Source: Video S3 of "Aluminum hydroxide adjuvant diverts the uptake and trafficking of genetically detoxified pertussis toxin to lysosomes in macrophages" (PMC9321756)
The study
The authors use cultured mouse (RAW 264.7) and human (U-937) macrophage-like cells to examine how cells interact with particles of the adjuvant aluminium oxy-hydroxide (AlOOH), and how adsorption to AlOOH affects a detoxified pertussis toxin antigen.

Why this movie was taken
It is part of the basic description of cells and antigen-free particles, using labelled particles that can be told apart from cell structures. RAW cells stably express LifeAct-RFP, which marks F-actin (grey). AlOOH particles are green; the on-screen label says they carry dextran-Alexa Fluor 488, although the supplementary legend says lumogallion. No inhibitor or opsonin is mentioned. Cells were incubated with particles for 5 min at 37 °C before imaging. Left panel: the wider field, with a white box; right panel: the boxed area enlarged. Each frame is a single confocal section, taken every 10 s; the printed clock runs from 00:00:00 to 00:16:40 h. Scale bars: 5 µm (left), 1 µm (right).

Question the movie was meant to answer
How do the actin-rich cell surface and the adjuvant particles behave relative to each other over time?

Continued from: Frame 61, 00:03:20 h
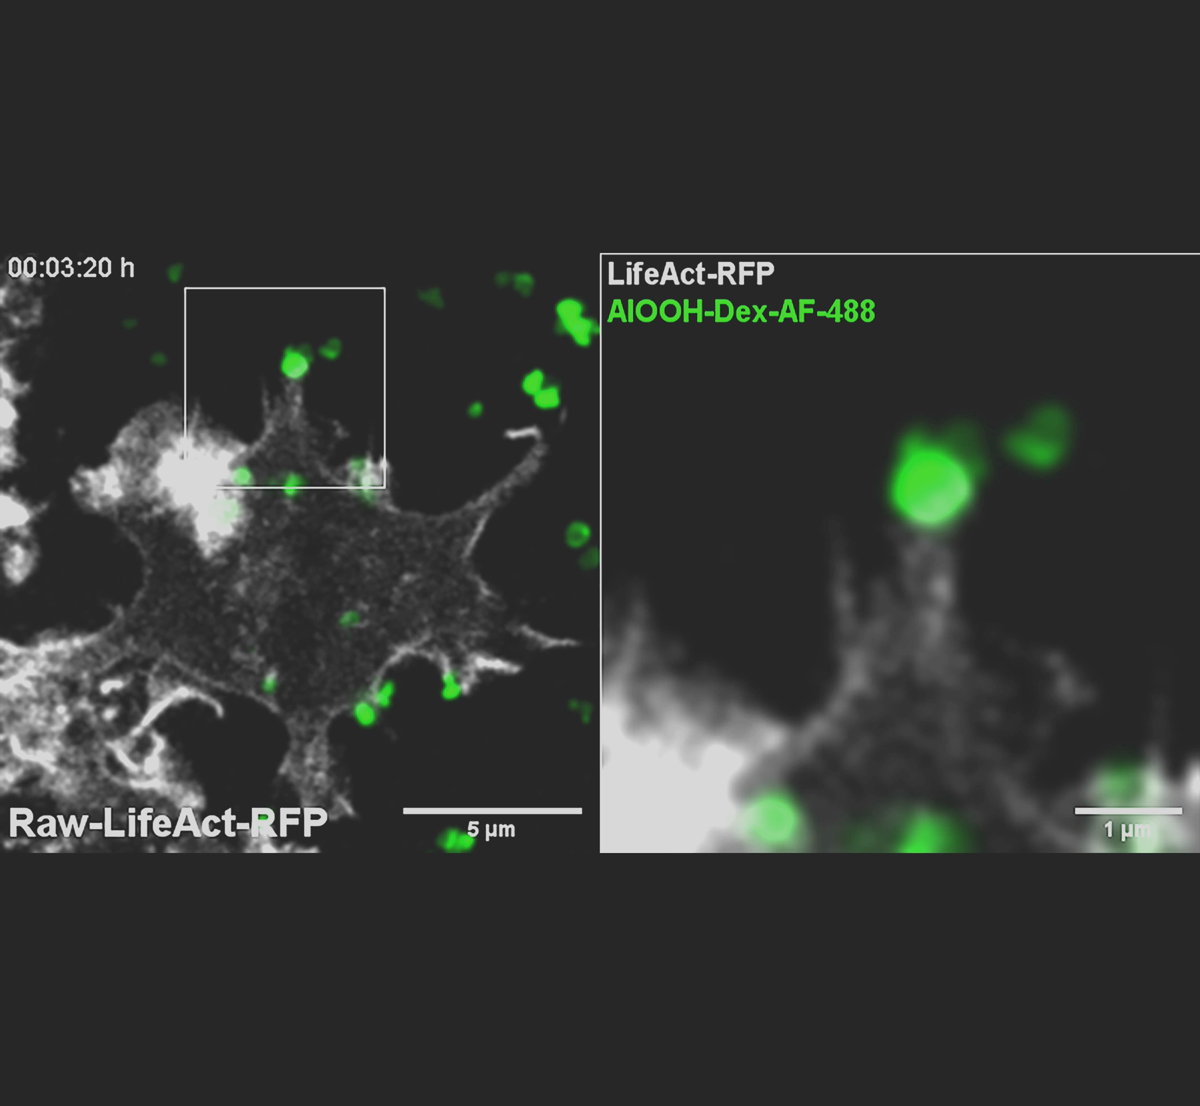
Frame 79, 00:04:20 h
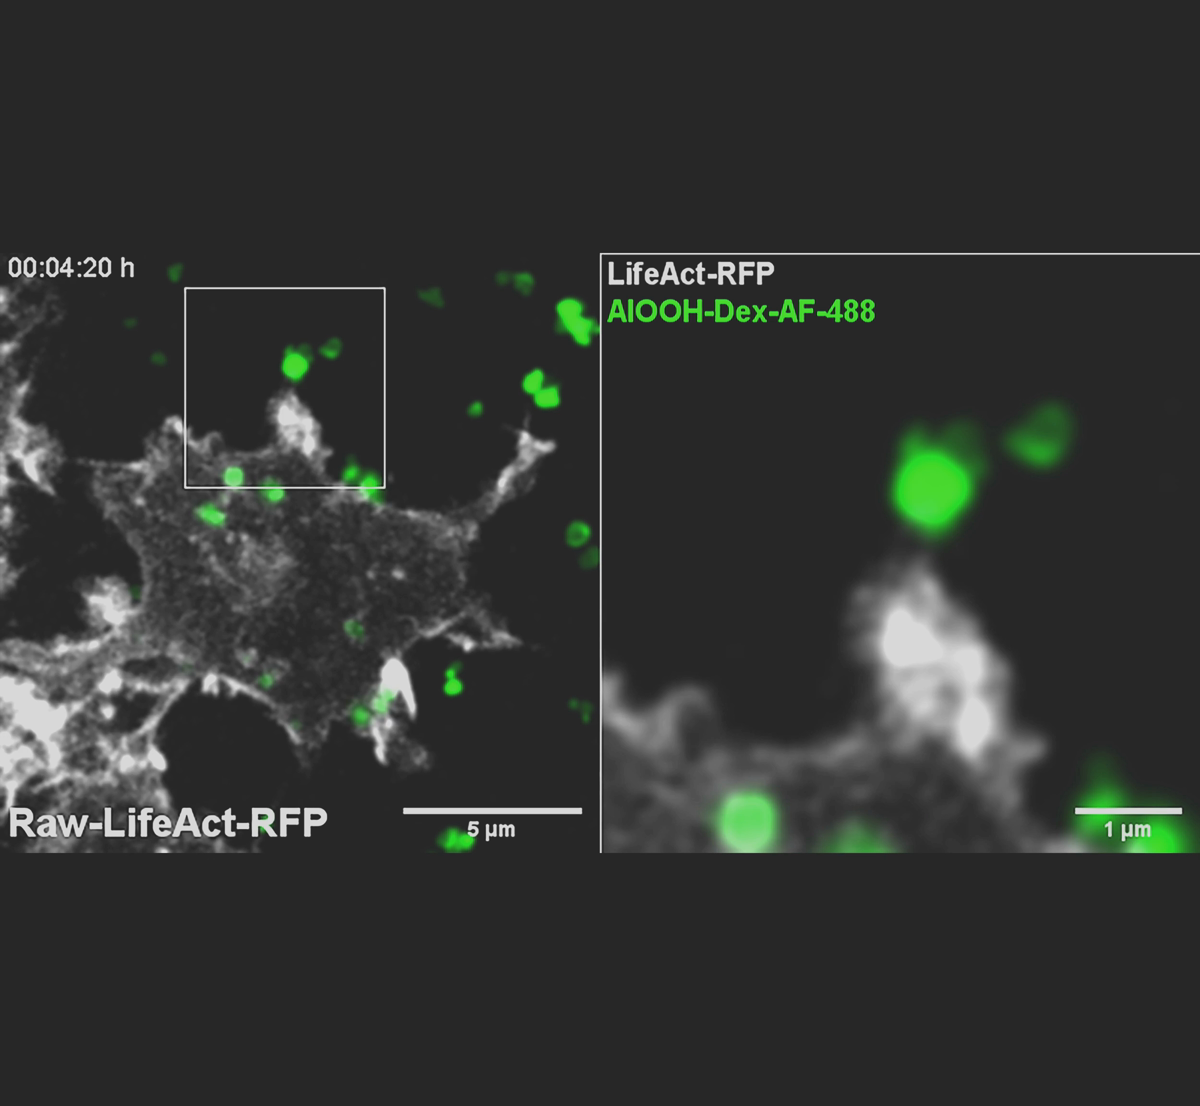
The macrophage loses its visible actin link to the particle, then rebuilds a protrusion toward it. By 220 s the stalk thins to a strand meeting the particle's pointed base; by 230 s it ends about 0.7 µm short, and by 240 s it has shrunk to a stump about 1 µm away. The particle barely moves, so the cell retracted without bringing it in. The pointed base could mean a pull on a loose aggregate, or simply a part that LifeAct no longer overlays. A thin, actin-poor membrane tether could persist unseen.

F-actin then builds up in the stump at 250 s, and the tip advances mostly over the next 10 s, to roughly 0.3 µm from the particle. Rapid branched assembly probably drives this. It could be ordinary re-ruffling, or signalling left by the first contact or an unseen tether. My earlier case for firm adhesion is weakened.

Elsewhere, the large ruffle rounds into a lobe and collapses, unmasking particles within the cell outline, and another protrusion withdraws from its particle, leaving it behind.

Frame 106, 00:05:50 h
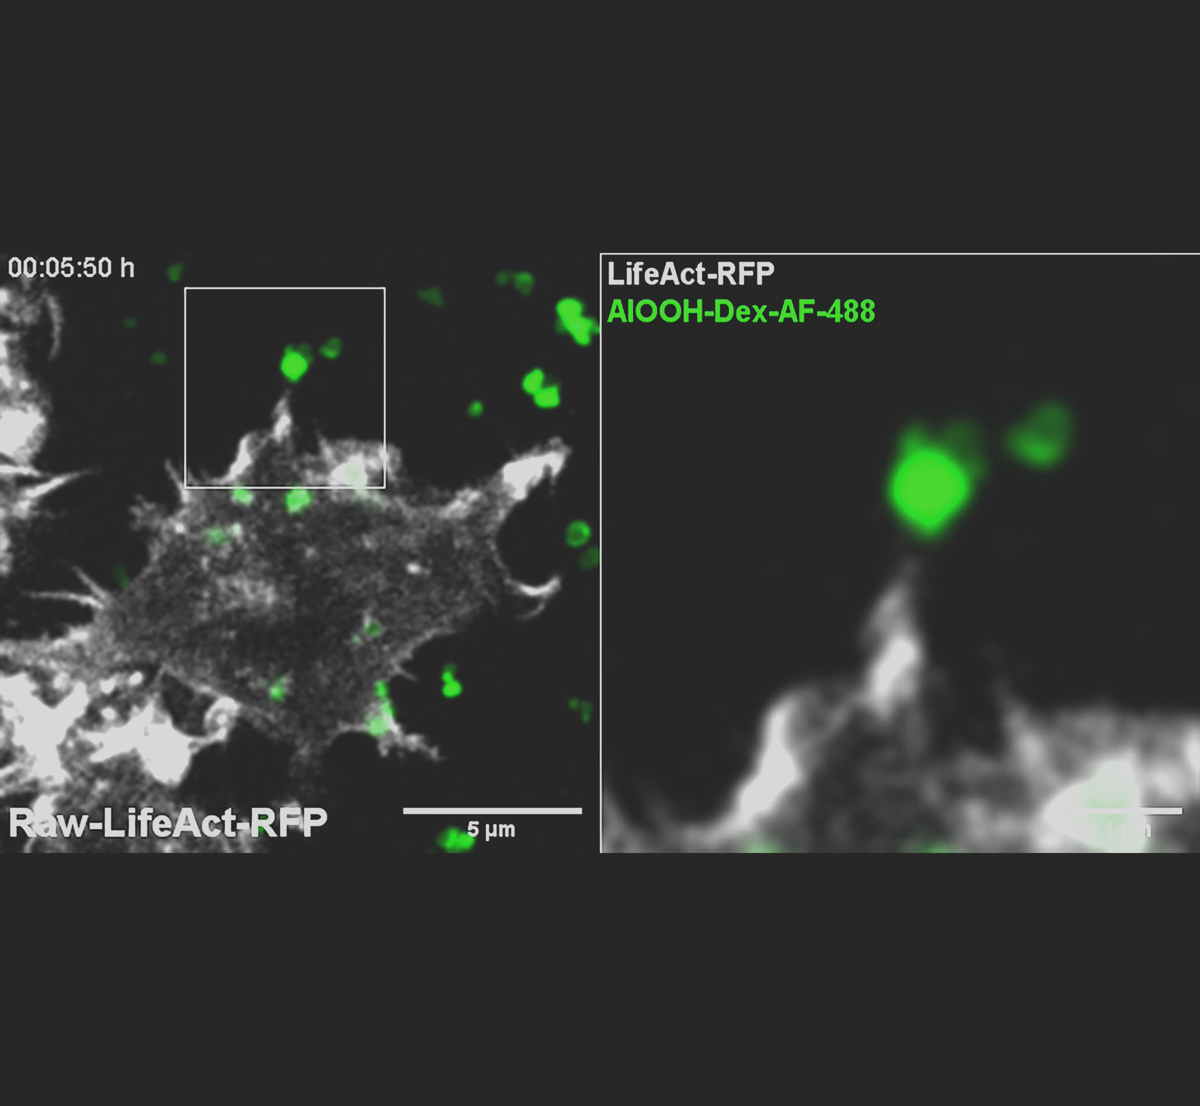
The macrophage repeats its earlier cycle on the particle: touch, thin, withdraw, rebuild. Its actin-rich knob makes contact by 270 s, then gives way to a dim stalk at 290 s and a strand at 300 s. The link is no longer visible by 320 s, but by 350 s renewed F-actin has brought a spike to about 0.3 µm from the particle. The particle shifts about 0.1 µm outward at contact and settles back as the stalk disappears, suggesting a push and release. Repeated return to this site favours a residual tether or lingering local signalling, though ruffling could revisit it by chance.

Beside the marginal cluster, dense F-actin persists on the cellward side from about 290 to 330 s, then a broad ruffle overlies the cluster. This is a stronger cup candidate, but uptake remains unproven. Particles within the cell outline shift by roughly 0.5 µm, several in similar directions, while most off-cell particles stay still, so they are probably attached or internalised.

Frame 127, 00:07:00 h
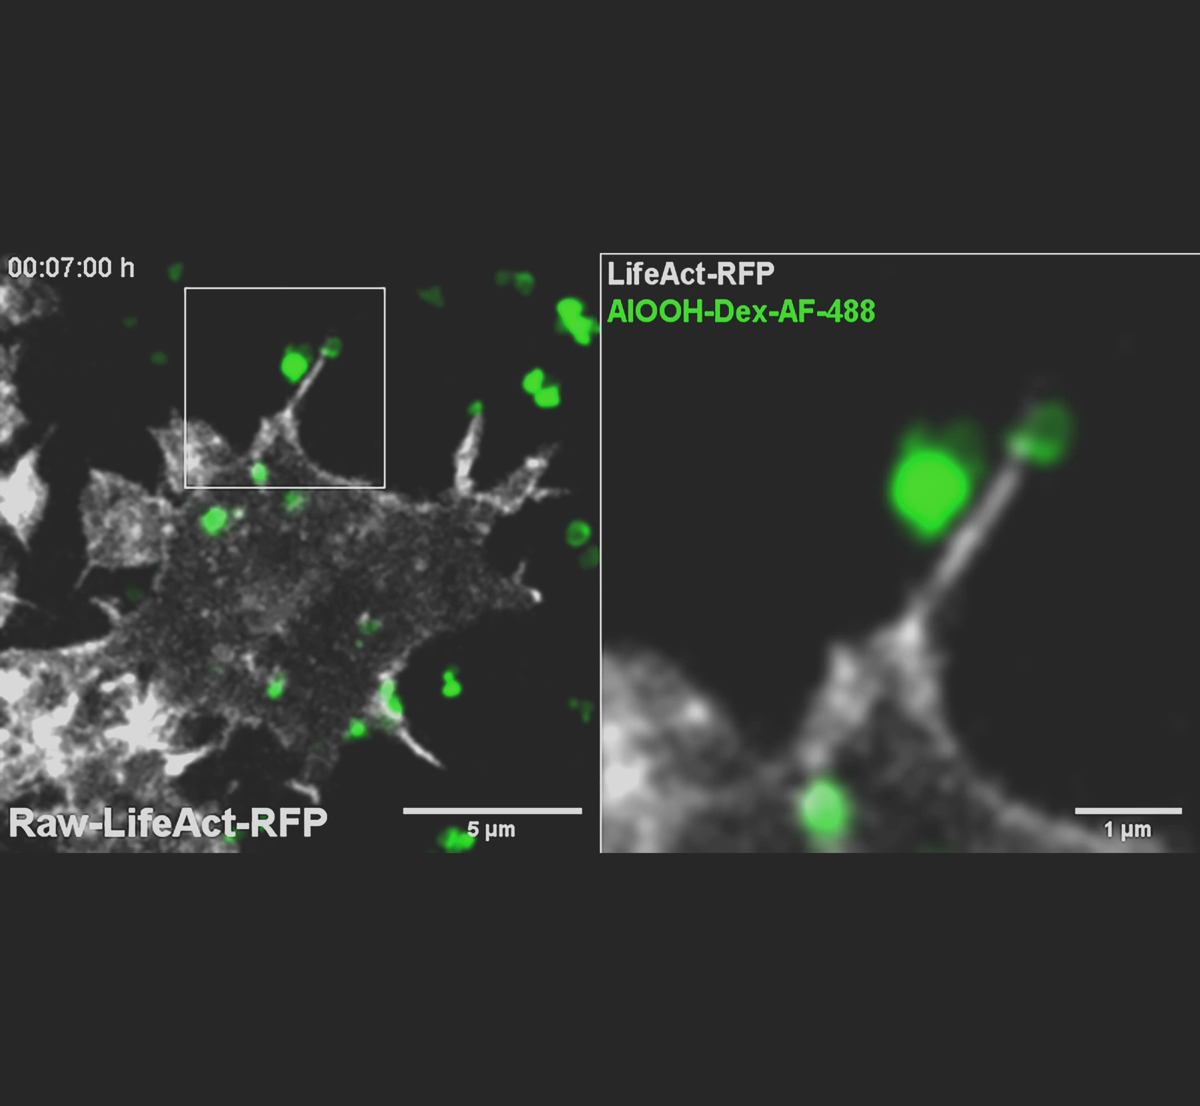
The macrophage switches from a broad ruffle to a filopodium that bypasses the first particle and reaches its smaller neighbour. The spike retracts by 360 s, then F-actin builds up at the base and flank. A dense strand advances to the first particle by 390-400 s and forks, one tip at the particle's base and one beside it. By 420 s the dense actin has largely collapsed, leaving a straight process about 2 µm long and roughly 0.2 µm wide that overlaps the neighbour. Probably a formin- or VASP-elongated, fascin-bundled filopodium grew from the side tip; its exposed length also reflects retreat of its base. Neither particle moves appreciably, so adhesion and pulling are unproven.

This weakens my case for a tether or signal specific to the first particle and favours repeated local probing. On another flank, a second spike grows out from about 360 s and by 410-420 s reaches a small isolated particle that no protrusion had visibly touched before, which also fits exploratory probing. Near the boxed protrusion, a particle within the cell outline shifts about 0.7 µm outward, so being carried with the cell need not mean inward transport.

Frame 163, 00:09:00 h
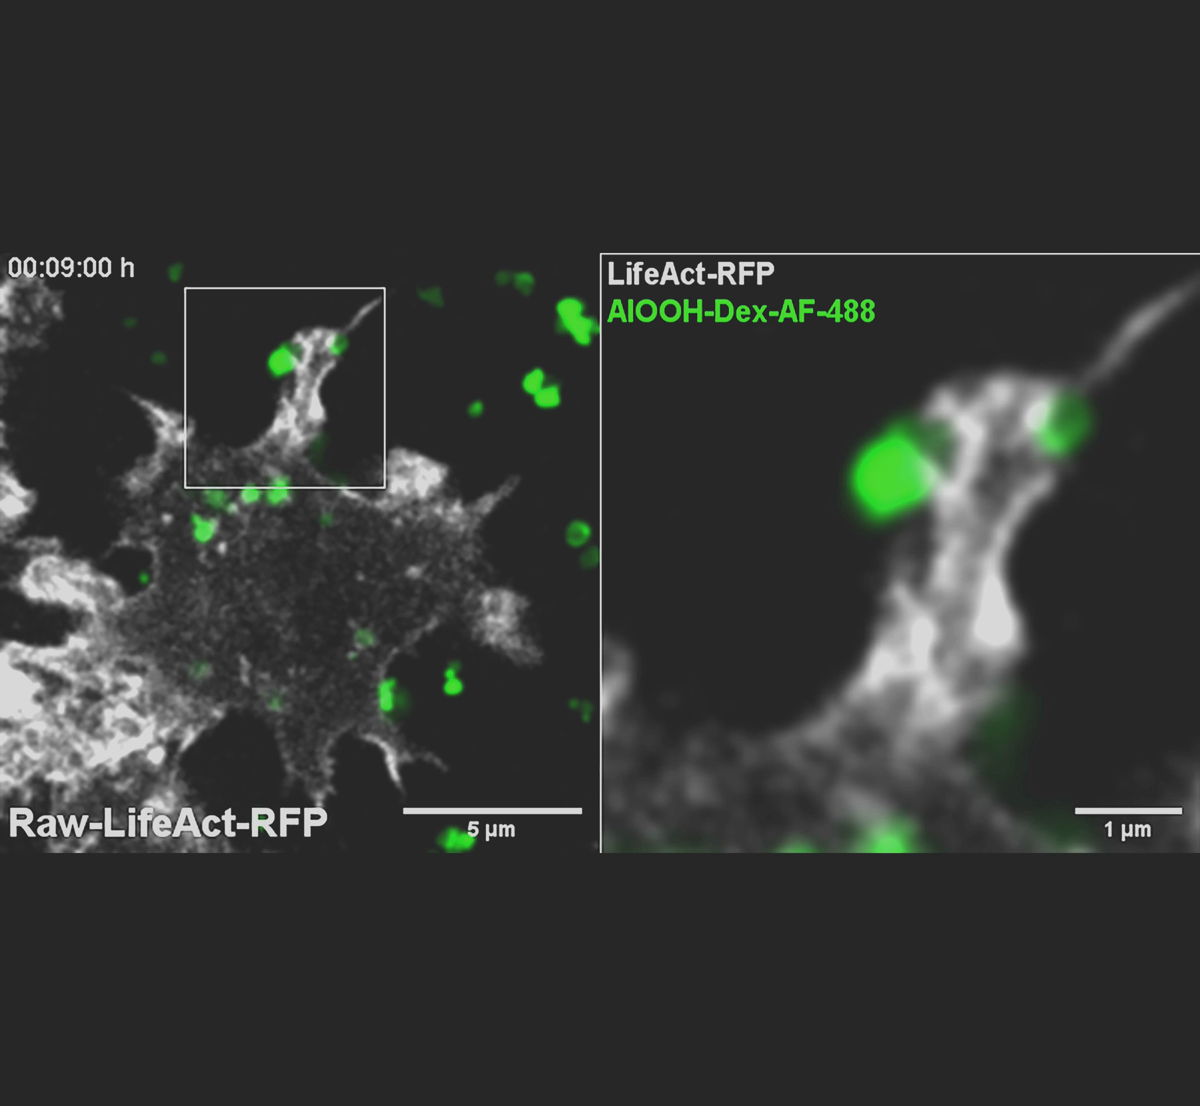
The macrophage turns its filopodium into a thick actin-rich ruffle that wedges between the two particles. By 440 s the filopodium tip has run more than 1 µm past the smaller particle, so this was probing rather than tip capture. F-actin then builds up at the base and along the shaft by 460 s and appears around and beyond the particles by 500 s. By 540 s a sheet roughly 1 µm wide touches both, with a filopodium still projecting ahead. Arp2/3-driven branching along the shaft could produce this; in other macrophages, sheets also rise along filopodia.

As the sheet widens after 500 s, the larger particle shifts about 0.35 µm sideways and its neighbour slightly the opposite way. That fits pushing apart, though the larger could be carried on adhering membrane. Neither moves cellward, and no cup closes.

A particle within the cell outline returns about 0.6 µm cellward, reversing its earlier excursion. Another protrusion again withdraws without its particle.

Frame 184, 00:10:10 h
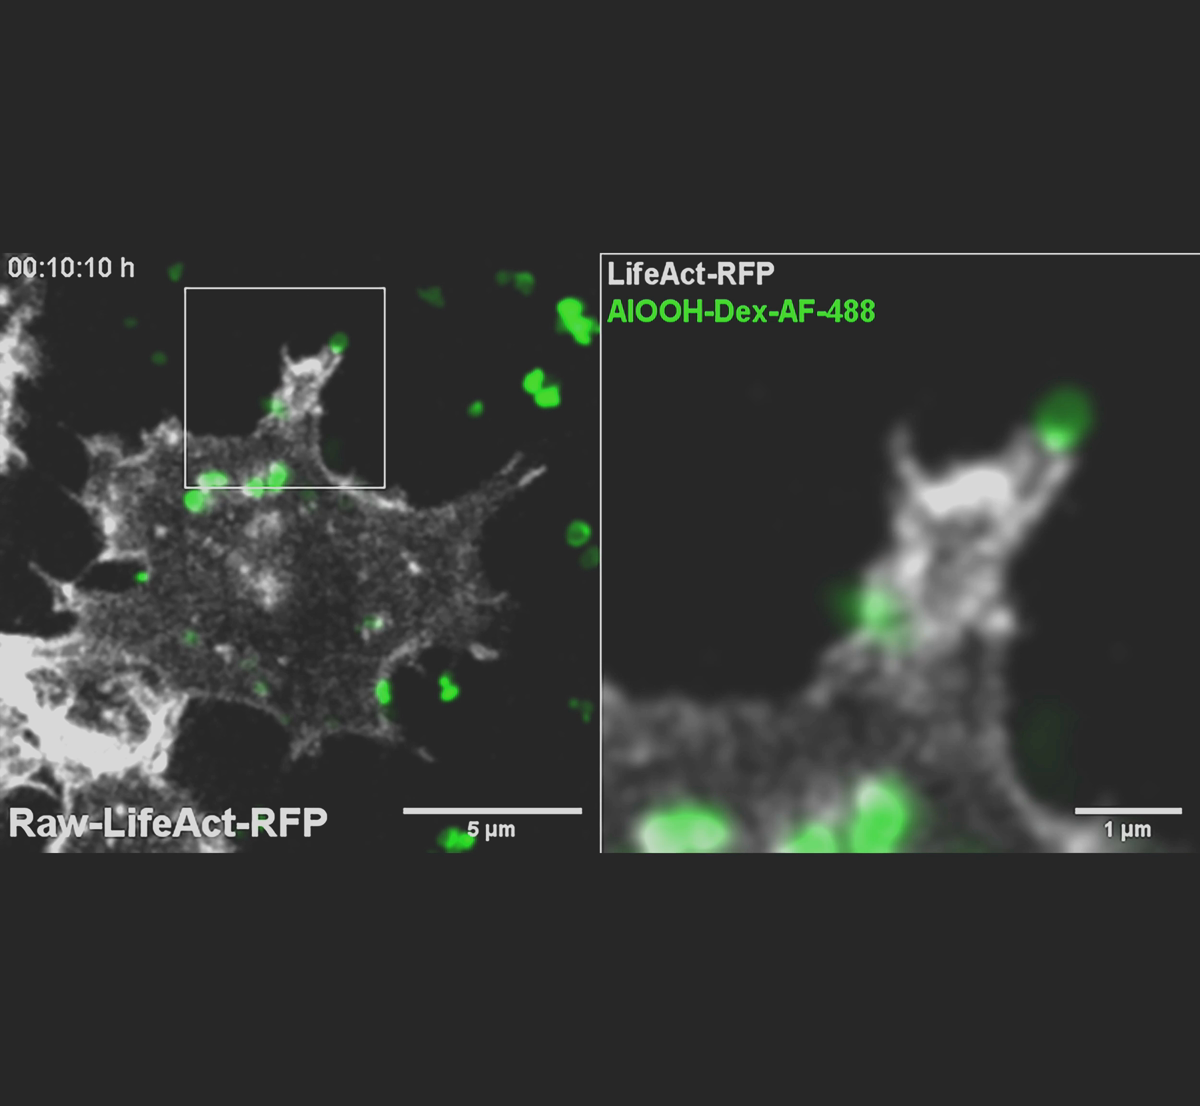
The macrophage now draws the larger particle toward its body, the first clear inward transport at this site. Its ruffle broadens to about 2 µm, and by 570-580 s LifeAct overlaps the particle, which has moved only about 0.2-0.3 µm. As the sheet narrows, the particle travels with it, covering about 1 µm from 580 to 610 s and roughly 1.3 µm cellward in all. This supports adhesion, which I had left unproven. The speed, near 2 µm/min, fits retrograde flow, probably with myosin contraction, carrying attached membrane.

The particle is almost lost by 590-600 s and partly reappears at 610 s on the protrusion's flank, so it probably tilted out of the section. It still overhangs the margin with no closed cup, so this may be surface transport rather than engulfment.

The smaller particle stays put on a thin arm while the sheet retracts beside it, leaving a concave, actin-dense edge. One protrusion therefore moves one particle but not the other, perhaps because the smaller is held by the substrate or touches a non-retracting part.

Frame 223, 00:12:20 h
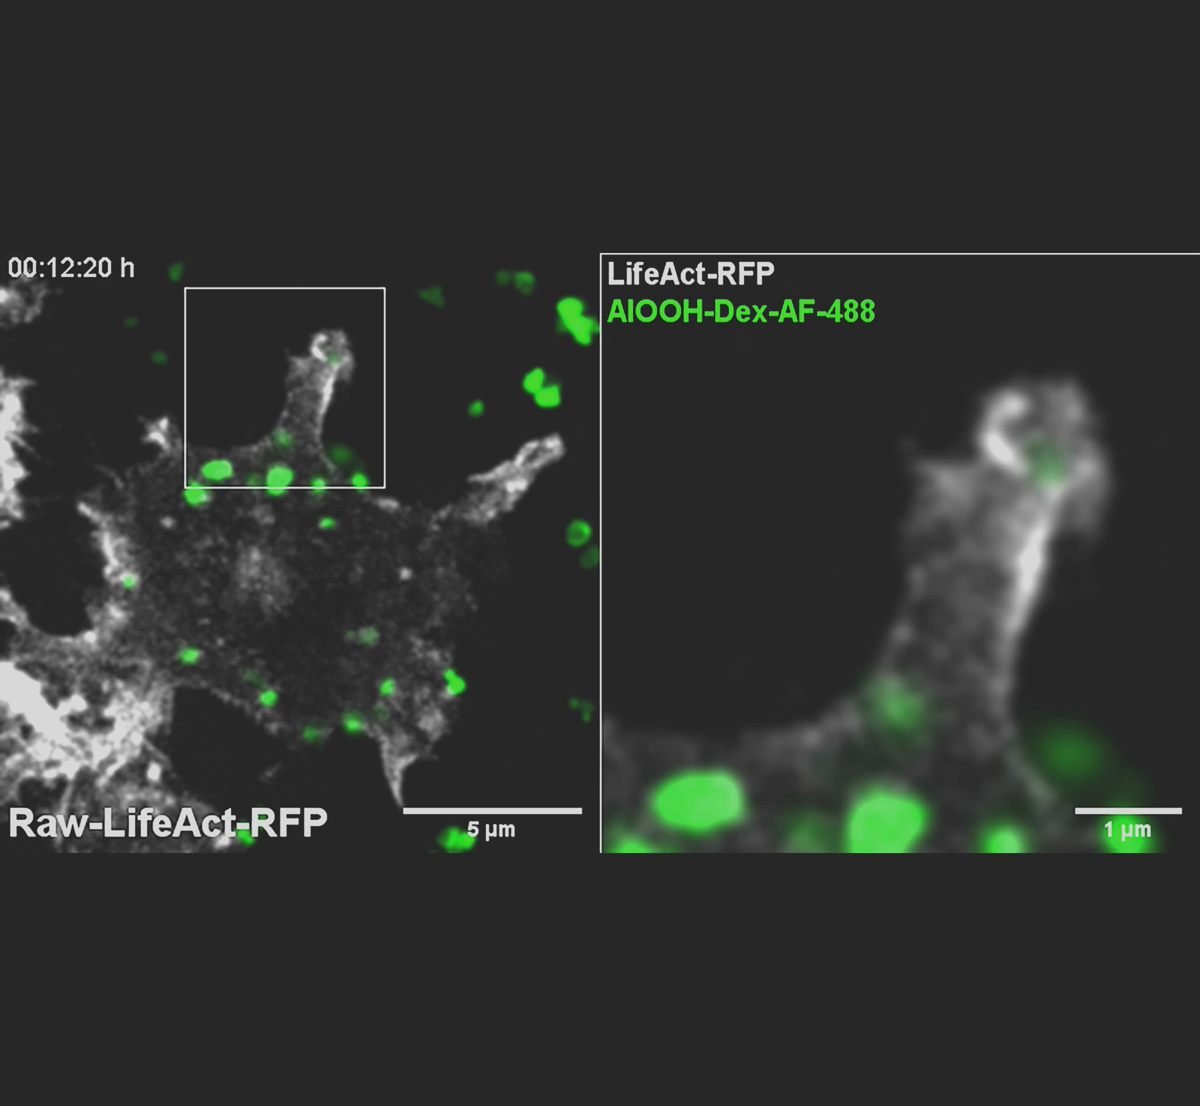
The macrophage now reaches the smaller particle afresh, wraps F-actin around it and starts to draw it in. The thin arm fades by 670 s, leaving that particle in place, so the arm was not dragging it. A regrown sheet touches it by 690 s, and by 720 s an actin-rich head over 1 µm wide surrounds its dimmed signal. This is the best phagocytic cup candidate at this site, though a curling ruffle, perhaps macropinocytic, would also explain the dark pocket beside it. The particle then shifts about 0.5 µm cellward by 740 s, so my idea that the substrate held it is weakened.

Meanwhile the larger particle drifts another 1 µm or so to the base of the protrusion, more slowly than before, even as the sheet extends outward past it. Rearward cortical flow carrying an attached particle fits this. Dense actin flares beside it at 690 s and disperses by 720 s, but one section cannot show whether the membrane has closed.

